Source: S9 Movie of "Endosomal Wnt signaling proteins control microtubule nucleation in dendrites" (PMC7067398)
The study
The authors ask how microtubule nucleation sites are positioned in dendrites of sensory neurons (mainly ddaE) in the body wall of living third-instar Drosophila larvae, and test whether Wnt signalling proteins take part.

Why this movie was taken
It is one of a set filming growing microtubule plus ends together with a tagged candidate protein. Here EB1-GFP (UAS-driven) labels growing plus ends, which appear as moving comets, and dsh-Clover reports dishevelled, a Wnt signalling scaffold, expressed from its own regulatory sequences. Both are green and share one channel, so colour cannot separate them; the authors rely on behaviour. No injury or knockdown is mentioned. Single panel, Zeiss LSM800 confocal, 1 frame per second; printed clock 0 to 66 s. No scale given. Methods say dendrite branch points were analysed in such movies. Author-added arrows may appear: red for dsh signal, white for plus ends. The caption mentions two examples; the label here matches the dsh-Clover one.

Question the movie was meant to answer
Where do growing microtubule plus ends first appear, and how does this relate to the dsh signal?

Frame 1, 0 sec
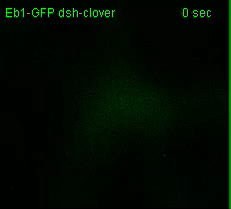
This is a dendrite of a sensory neuron, probably ddaE, in the body wall of a living larva, and the widened, roughly three-cornered glow with faint arms leading away probably marks a branch point. The dendrite's microtubules carry cargo and support its shape. From other work, most of them in fly dendrites point their plus ends toward the cell body, and because no centrosome organises them, new ones must be nucleated locally, with branch points a favoured site for γ-tubulin. EB1-GFP binds only the growing plus end, so a new or regrowing microtubule should appear as a comet that starts at a point and travels. Dishevelled, the scaffold that gathers Wnt signalling proteins at membranes, should instead appear as signal that persists in place or moves differently. The experiment asks whether comets start where dishevelled sits. A start alone could also be an existing microtubule rescued from shrinkage, or one rising into focus.

At time zero, the dendrite shows only weak, diffuse signal, strongest in the branch region, probably soluble EB1-GFP plus dishevelled and perhaps blurred by focus. No comet or discrete dishevelled spot can be resolved, so neither growth nor its origin can be judged yet; this does not mean that the microtubules are inactive.

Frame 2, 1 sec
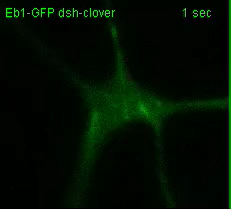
The neuron has not assembled this signal in one second. Protein synthesis and microtubule growth are far too slow to fill every arm at once, so the first frame was probably out of focus or poorly rendered. What looked three-cornered is a broad junction where four clear processes and a fainter fifth meet, which fits a complex branch point, although the movie does not show where the cell body lies.

Diffuse signal fills the junction, probably mostly soluble EB1-GFP waiting to bind plus ends. Against it stands a short, bright, elongated patch near the base of the two processes on one side, with weaker streaks at the mouth of the thickest process and within the thin process opposite. Each could be EB1 on a growing plus end or dishevelled held in place. One sharp frame cannot separate these, nor show where any comet began; the test is which signals travel and which stay.

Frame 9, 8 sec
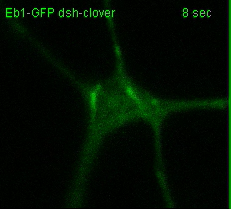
Three microtubules are growing in or beside the branch junction, each adding tubulin at a plus end bound by EB1-GFP. One streak leaves the mouth of the thickest process and runs along the junction's side wall; its rear advances with its tip, as expected when EB1 binds fresh lattice and drops off as it ages. By 8 s its leading end is hooked, perhaps because the microtubule bends along the membrane, though a second plus end is possible. The bright patch seen earlier also travels toward the thin opposite process, which makes it more likely a comet than anchored dishevelled. Farther out in that thin process, a third comet moves steadily away from the junction until about 5 s.

A faint spot at the base of the side process stays almost in place, dimming around 6 to 7 s, while a spot inside the thin process, nearer the junction than the third comet, barely moves from 2 s onward. These are candidates for dishevelled, but a paused plus end could look similar. All three comets existed at the first sharp frame, so their birthplaces remain unknown.

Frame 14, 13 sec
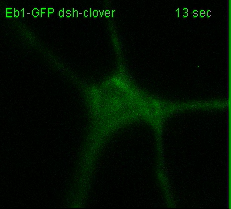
One microtubule has probably stopped growing while another keeps going. The wall-side streak loses its hooked tip, then fades almost in place from 10 to 13 s, as expected when a plus end stalls or shrinks and EB1 leaves the lattice. It could also have tilted out of focus, since signal softens generally at 13 s.

The central comet dims and breaks up around 9 to 10 s, then reappears farther along its path as a clear streak. By 13 s its tip has reached the junction's upper margin, beside the thin process rather than inside it. A brief focus change or a second plus end on the same track could explain the gap.

The spot inside the thin process now moves away from the junction between 8 and 12 s, following the direction of the comet that went before it, then dims. My earlier reading of it as anchored dishevelled therefore looks weaker; it is more likely a plus end that resumed growth after a pause. The flickering spot at the side process's base, and another partway along the lower thin process, stay put and are better candidates. No comet clearly starts at either.

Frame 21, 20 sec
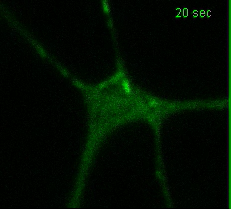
A strong new signal appears just inside the junction at the base of the upper thin process: a short, intense, elongated patch at 20 s where nothing discrete was visible at 19 s. It could be a freshly EB1-loaded plus end, from nucleation or rescue, or a dishevelled cluster. Because the dendrite also refocuses at that moment, the patch may simply have risen into view; only later travel can tell.

The central comet does not end at the upper margin. It dims at 16 s, returns slightly farther along at 17–18 s, and by 20 s a band of EB1-GFP reaches along that margin toward the neighbouring upper process, so the microtubule has probably turned to follow the membrane.

I was probably too quick to call the wall-side microtubule stopped. Signal reappears ahead of it at the mouth of the neighbouring upper process at 14–16 s and extends slightly into it by 20 s, fitting slow growth after a pause. Farther out in that same process, another plus end is already travelling the opposite way, toward the junction.

The spot at the side process's base shifts outward at 14–16 s, returns by 17 s, and is there again after the blur. It remains a candidate for dishevelled, though not a rigidly anchored one, and no comet has visibly started there.

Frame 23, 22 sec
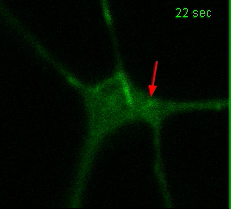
The patch at the base of the upper thin process now behaves like a growing plus end. Its tip pushes into the junction from 20 to 22 s, while its rear barely moves, lengthening it into a fading streak. EB1 may still coat recently added lattice, or the microtubule may be settling into the focal plane. This makes a fixed dishevelled cluster less likely, but does not prove nucleation there.

Farther out in the same process, another EB1-GFP spot moves steadily toward the junction. In the neighbouring upper process, the spot advances away from the junction, supporting continued growth of the wall-side microtubule, if it is the same one. These opposite directions could still share one polarity if that arm leads to the cell body, which this movie does not show.

The authors' red arrow identifies the spot at the side process's base as dishevelled. It remains nearly in place but dims and blurs by 22 s; no comet visibly leaves it.

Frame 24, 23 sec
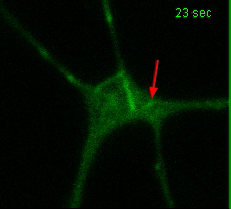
The microtubule that entered from the upper thin process keeps growing. Its EB1-GFP tip advances farther across the junction toward the lower wall, and the streak behind it remains lit back to the process base. That long trail could be EB1 that has not yet left recently added lattice, or a microtubule now lying flatter in the focal plane. The next plus end in that process also moves slightly closer to the junction.

At the arrowed dishevelled site, the signal now looks like a short streak slanting into the junction rather than a spot. A plus end may be emerging there, but a hint of this shape was already present at 22 s and focus has sharpened, so only continued travel away from the site would support a start.

The spot partway along the lower thin process is distinct again, but it now lies closer to the junction than it did at 20 s. That slow advance weakens the case for an anchored cluster; a slow plus end, or dishevelled carried on a moving vesicle, would fit as well.

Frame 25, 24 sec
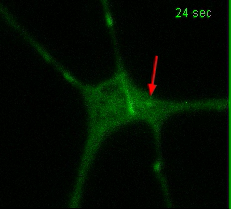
The microtubule crossing the junction is still adding tubulin, and its EB1-GFP now looks more like a typical comet: the tip advances toward the lower wall and stays brightest, while the trail back to the process base thins and dims. EB1 leaving the older lattice would explain this, and it weakens the idea that a microtubule had merely settled into focus. The next plus end in the same upper thin process also moves closer to the junction and brightens.

In the neighbouring upper process, the near spot edges farther away, while a fainter patch farther out appears to have shifted toward the junction. If that continues, this arm holds microtubules of both polarities.

At the arrowed dishevelled site, the slanting streak has shrunk back to a compact spot instead of travelling, so the emerging plus end I suggested at 23 s now looks unlikely. The spot in the lower thin process brightens in place, consistent with an anchored cluster, though focus could contribute.

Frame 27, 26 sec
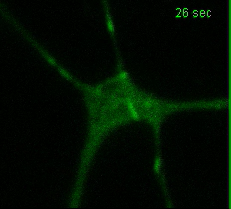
The microtubule crossing the junction nears the lower wall, and its EB1-GFP is now a compact comet detached from the upper thin process, as expected when EB1 leaves older lattice. At that process's base, where this comet first showed at 20 s, a distinct spot appears at 25 s and persists at 26 s. It could be a dishevelled cluster, a second plus end starting there, or the front of another comet. The plus end farther out continues toward the junction but is still well short of the spot.

In the neighbouring process, the near spot moves outward while the farther one moves inward, strengthening the case for mixed polarity there.

The arrowed dishevelled spot brightens at 25 s, then dims with little displacement; no comet leaves it. The lower thin process's spot lengthens toward the junction, so calling it simply an anchored cluster may be wrong: a plus end could be emerging there, or arriving. Continued travel would support this.

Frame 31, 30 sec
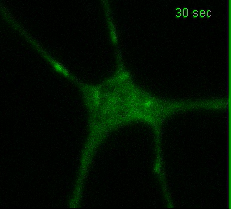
The microtubule that curved along the upper margin has probably turned the corner at the mouth of the neighbouring upper process and now grows down the junction's side wall. Its EB1-GFP lingered faintly at that corner from 22 to 26 s, brightens into a distinct spot by 28 s, then lengthens toward the thickest process by 30 s while its rear clears. Because the signal can be followed along the margin to this corner, arrival is more likely than a new start, although it is faint enough around 24–25 s that a start or rescue there cannot be excluded. No dishevelled is marked at this corner.

The crossing microtubule does not stop at the lower wall: its EB1-GFP bends along it toward the base of the lower thin process, probably guided by the membrane or existing microtubules, and fades by 30 s. In the neighbouring process, the two opposing spots converge into one bright patch, as expected if antiparallel plus ends meet and pass.

The arrowed dishevelled spot brightens nearly in place. The spot at the upper thin process's base also stays, favouring an anchored cluster over a starting comet. The lower thin process's spot dims without advancing, weakening my suggestion of an emerging plus end.

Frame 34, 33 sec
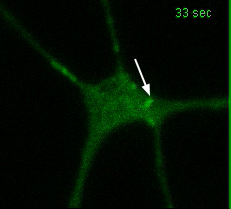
A plus end is probably now starting at the dishevelled site. The persistent spot at the base of the side process blurs at 31–32 s, then sharpens by 33 s into a brighter streak slanting into the junction, where the authors' white arrow marks a plus end. Nucleation or rescue could load EB1 onto a fresh tip here, but a similar streak at 23 s shrank back, so travel away from the site is still needed.

Nearby, a patch brightens at the base of the lower thin process, perhaps the wall-bending microtubule reappearing. The spot at the base of the upper thin process has faded while another appears on the margin between that process and the side process, so calling it anchored was probably too firm.

In the neighbouring upper process, the merged patch stretches both outward and toward the junction, as expected if antiparallel plus ends have passed. The plus end rounding the corner extends a little farther down the side wall at 31 s, then is no longer distinct, so it has stalled or left focus. The comet in the upper thin process keeps approaching.

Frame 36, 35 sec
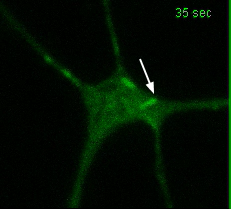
A microtubule is probably growing from the dishevelled site, because the EB1-GFP streak there lengthens steadily through 35 s instead of shrinking back as it did at 23 s. Nucleation or rescue at the site would explain this. Its direction is unsettled: the inner end reaches farther into the junction, while the outer end shifts toward the side process's outer wall, where the authors' white arrow follows. Two plus ends, or one microtubule tilting into focus, remain possible.

A second possible start lies along the junction's upper margin. The faint spot seen there at 33 s brightens and extends toward the base of the upper thin process while its other end stays nearly put, so it now behaves like a plus end. No arrow marks dishevelled there.

In the neighbouring upper process, the merged patch separates into two spots, the outer one still moving outward, which supports antiparallel plus ends having passed. The patch at the lower thin process's base lengthens briefly, then dims, so its identity stays open.

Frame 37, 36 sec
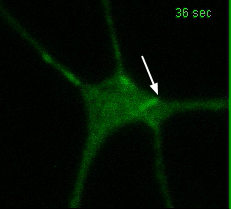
The microtubule at the dishevelled site is probably still growing. Its EB1-GFP streak reaches slightly farther toward the side process's outer wall, where the white arrow follows, but it also dims, and its inner end extends a little too. One second of change this small, with softer focus, cannot settle the direction. The arrow shows the authors' reading of the outer end as the plus end, and a rear that clears while that end advances would confirm it.

The upper-margin signal is more convincingly a plus end: its front advances to the base of the upper thin process while its rear dims, as expected when EB1 leaves older lattice. It is heading out of the junction into that process, opposite to the earlier comets arriving from it.

In the neighbouring upper process, the two plus ends separate further. The inner one moves to the junction's mouth and the outer one edges away, strengthening the case for mixed polarity in this arm.

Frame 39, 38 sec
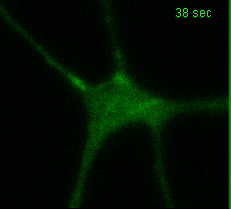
The plus end at the dishevelled site probably still grows toward the side process. Its EB1-GFP becomes brightest near the outer end at 37 s, and that end edges slightly farther along the outer wall, the direction followed by the white arrow, which is gone by 38 s. However, the inner end has not cleared: by 38 s the signal is a longer, fainter band reaching back into the junction. EB1 may be lingering on recently added lattice, or a second plus end may be growing inward; softer focus here prevents a choice. The start at this site remains likely, but its exact origin is unresolved.

The upper-margin plus end slows at the mouth of the upper thin process, where its signal rounds up, perhaps as the microtubule turns into the narrow shaft.

In the neighbouring upper process, the inner microtubule clearly grows to the junction's edge as a bright comet. The outer spot fades, so its outward growth can no longer be followed confidently.

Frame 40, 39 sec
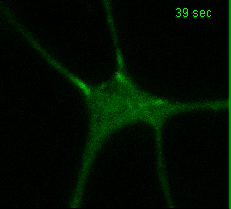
The microtubule at the dishevelled site probably does grow outward. Its EB1-GFP shrinks from a long band to a compact spot near the side process's outer wall, while the inner part fades to faint traces. EB1 leaving older lattice behind an advancing tip would produce this clearing, and it weakens the idea of a second plus end growing inward. The outer end itself moves very little, however, and the dendrite refocuses in this second, so the compact spot could also be anchored dishevelled seen more sharply.

In the neighbouring upper process, the inner microtubule keeps adding tubulin, and its bright comet now reaches the junction's edge.

In the upper thin process, the plus end at the mouth stays nearly in place, so it may be paused. A separate streak just inside the shaft is now distinct, probably the plus end that has been approaching from farther out. The two may therefore be about to meet, although one frame cannot show the streak's direction.

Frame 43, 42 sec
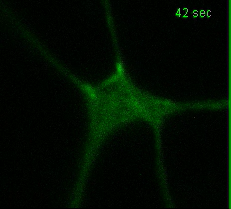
Another microtubule is probably starting along the junction's upper margin, this time on the stretch between the two upper processes, and growing toward the upper thin process. A faint EB1-GFP mark there at 39 s brightens, then lengthens until its front joins the signal at that process's base by 42 s, while its rear stays nearly put. The start at 33–36 s lay on the other side of that process's base, toward the side process, so these are two separate places rather than one repeated source. A comet ran along this same stretch in the opposite direction around 17–22 s, so the new plus end belongs to a different microtubule. Nucleation, rescue and rising into focus all remain possible, and no arrow marks dishevelled there.

At the base of the upper thin process, the mouth and shaft signals merge into one bright spot as the shaft behind clears. The inbound plus end has probably reached the other one, but which continues is unclear.

In the neighbouring upper process, the microtubule crosses into the junction, and its comet slows and dims by 42 s.

The signal from the dishevelled site fades while shifting slightly outward along the wall, which modestly favours a plus end over an anchored cluster.

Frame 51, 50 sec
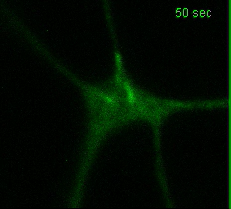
The microtubule that probably started at the dishevelled site does grow into the side process. Its EB1-GFP brightens at the process's mouth at 43 s, then travels outward along the shaft until about 47 s before becoming too faint to follow. This sustained travel makes anchored dishevelled an unlikely explanation for the moving signal and supports the authors' plus-end reading. However, no distinct spot remains at the site afterwards, even when focus returns at 48–50 s. The dishevelled may have dispersed or left the focal plane, or the earlier spot may itself have been a paused plus end. Nucleation versus rescue remains unresolved.

The upper-margin microtubule probably turns into the upper thin process: its trail along the margin clears while the signal stretches outward, with a distinct leading end farther up the shaft by 50 s.

Just inside the junction, another streak becomes strong by 49 s. It could be the inbound plus end after passing the outbound one, and its brightest part shifts inward by 50 s, but a patch deeper in the junction at 47 s leaves outward growth or a new start possible.

From the neighbouring upper process, the inbound microtubule keeps growing: its comet is displaced farther into the junction, so its dimming at 42 s was not a stop.

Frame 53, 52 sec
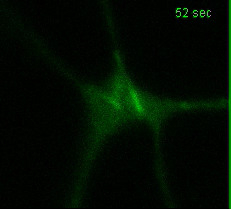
Two microtubules keep growing through the junction, both with plus ends pointing inward from the upper processes. The strong EB1-GFP streak below the upper thin process advances toward the lower wall between 50 and 52 s, and its rear moves forward too. This shift of the whole comet favours inward growth over the outward growth I left open at 50 s. Its track resembles that of the microtubule that crossed at 20–26 s, so both may follow the same underlying bundle, though the comet's birthplace is still unresolved. The microtubule from the neighbouring upper process also extends deeper into the junction; its comet dims at 52 s, partly because focus softens.

In the upper thin process, the outbound plus end moves slightly farther from the junction by 51 s, continuing its steady advance, then fades as focus softens. Outward growth in that arm therefore remains the better reading, running opposite to the inbound comet.

A faint signal in the side process shifts a little outward beyond its base and is distinct at 52 s. It may be a second plus end following the first into that arm, but so short a track leaves dishevelled possible.

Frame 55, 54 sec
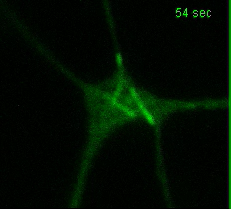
Two microtubules are still adding tubulin across the junction. The one below the upper thin process now reaches the lower wall beside the base of the lower thin process. Its EB1-GFP tip advances through 53 and 54 s and stays brightest while its rear holds, so the streak lengthens, probably because EB1 has not yet left the recently added lattice. The microtubule from the neighbouring upper process also extends toward the lower wall, so its dimming at 52 s was not a stop.

A third streak is now distinct, running from near the upper thin process to meet the second microtubule's trail at an angle. It could be a plus end growing along another track or a new start. Because the dendrite refocuses at 54 s, however, it may simply have come into view. The same caution applies to the brighter patch in the upper thin process.

In the side process, the faint spot lies farther outward than at 52 s, favouring a plus end over anchored dishevelled, though blur at 53 s interrupts the track.

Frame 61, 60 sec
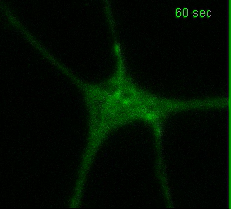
The microtubule crossing the junction turns into the lower thin process, then its growth slows or stalls. Its EB1-GFP tip bends along the wall and reaches the process's mouth by 56–57 s, then hardly advances and dims by 60 s, as expected if EB1 leaves a slowing plus end. The second microtubule meets the first one's track at 55–56 s and appears to follow it along the wall, perhaps guided by the same bundle or membrane. A compact spot near that bend at 59–60 s could be its plus end or a dishevelled cluster.

In the upper thin process, outward growth halts or slips back slightly at 54–57 s, then resumes as a compact comet from 57 to 60 s. This could be one microtubule pausing, or a second outbound plus end replacing the first. In the side process, the spot keeps moving outward until about 56 s, more slowly than the comet from the dishevelled site, then slows and fades, so it is probably another plus end growing into that arm.

The third streak fades without visible growth. Two new spots in the central junction by 60 s could be starts, dishevelled, or structures brought into focus; neither has travelled.

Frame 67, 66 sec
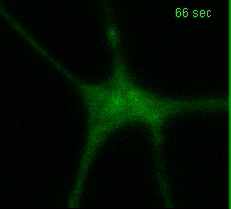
The microtubule in the upper thin process keeps growing out of the junction. Its EB1-GFP comet advances along the shaft through 66 s while the trail behind it stays dim, the clearest sustained outward growth in this arm, although the cell body's location is still unknown.

In the central junction, the spot nearer that process creeps deeper from 61 to 64 s, then sits nearly still, so it is probably a slow plus end. Its neighbour holds its place until 63 s, then is no longer distinct as the first reaches it, leaving anchored dishevelled or a paused plus end possible. Another spot appears along the junction's upper margin at 65 s, but defocus at 66 s prevents testing for travel.

The spot at the lower-wall bend dims without advancing, fitting a stalled second microtubule or dishevelled.

Overall, the movie supports one plus end probably starting at the arrowed dishevelled site and later travelling away. No distinct spot has reappeared there, so the movie does not show dishevelled persisting independently of the comet. Other possible starts had no marked dishevelled, and nucleation cannot be separated from rescue.

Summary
A dendrite has no centrosome organising its microtubules, so it must start new ones locally, and this junction acts as both a crossroads and a possible source. EB1-GFP binds growing plus ends and leaves older lattice, producing moving comets. Dishevelled, in the same channel, should move little by comparison. From 1 s, microtubules already grow into and across the junction. One crosses, curves along the upper margin at 13–22 s, and probably turns down the side wall by 31 s. Another enters from the base of the upper thin process at 20 s, crosses, and bends along the lower wall by 30 s; a third takes a similar route at 50–57 s. In the neighbouring upper process, two oppositely moving plus ends converge by 30 s and separate by 35–36 s. At the side process's base, a slowly creeping spot, arrowed as dishevelled at 21–25 s, gives way to an EB1-GFP streak at 33 s. A comet travels from this region into the side process at 43–47 s, and a slower one follows in that arm at about 50–56 s. By 66 s another microtubule is growing outward in the upper thin process.

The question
Partly answered. One plus end probably first appears at the marked dishevelled site: a spot stays near there until about 30 s, a streak replaces it at 33 s, and its signal moves outward to 47 s. The false start at 23–24 s, refocusing, and fading near 42 s leave the exact origin uncertain. After the comet leaves, no distinct spot remains at the site, even in sharp frames. In the companion movie with overexpressed dsh-GFP, the arrowed spot is still present after its comet has left. Here the spot could therefore have been dishevelled that dispersed or a plus end that had paused. Other plus ends seem to start along the upper margin, where no dishevelled is marked, and many enter already growing. A shared channel, one site and possible rescue mean the movie shows an association in place and order, not that dishevelled causes nucleation.

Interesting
1. The neighbouring upper process probably contains microtubules of both polarities: two comets approach at similar, steady speeds, meet and continue (20–38 s). The upper thin process also carries comets both ways. Fly dendrites normally have more than 90% of their microtubules with minus ends away from the cell body (PMC5940173), so this could reflect new microtubules not yet sorted, or an unusual arm. I am confident of the opposite movements; longer movies that include the cell body would establish which polarity is which.

2. The upper margin may produce plus ends at two separate places, on either side of the upper thin process's base (about 33 and 39 s). Each could be a nucleation site or a stable stub that is rescued. Confidence is moderate to low because focus varies. Since some dishevelled spots in these neurons move together with Rab5 endosomes (PMC11703082), staying still is an imperfect test for dishevelled. Labelling γ-tubulin, dishevelled and EB1 in separate colours, then reducing γ-tubulin, would help distinguish these.

3. Plus ends often follow curved, shared tracks: two cross and bend along the lower wall (20–30 and 50–57 s), and another follows the upper margin around a corner. Existing bundles or the membrane cortex may guide them; in these neurons, kinesin-2 linked to plus ends through Apc can steer growth along stable microtubules at branch points (PMC5940173). I am fairly confident of the shared routes, not their cause; imaging microtubules with EB1, then reducing kinesin-2 or Apc, would test it.

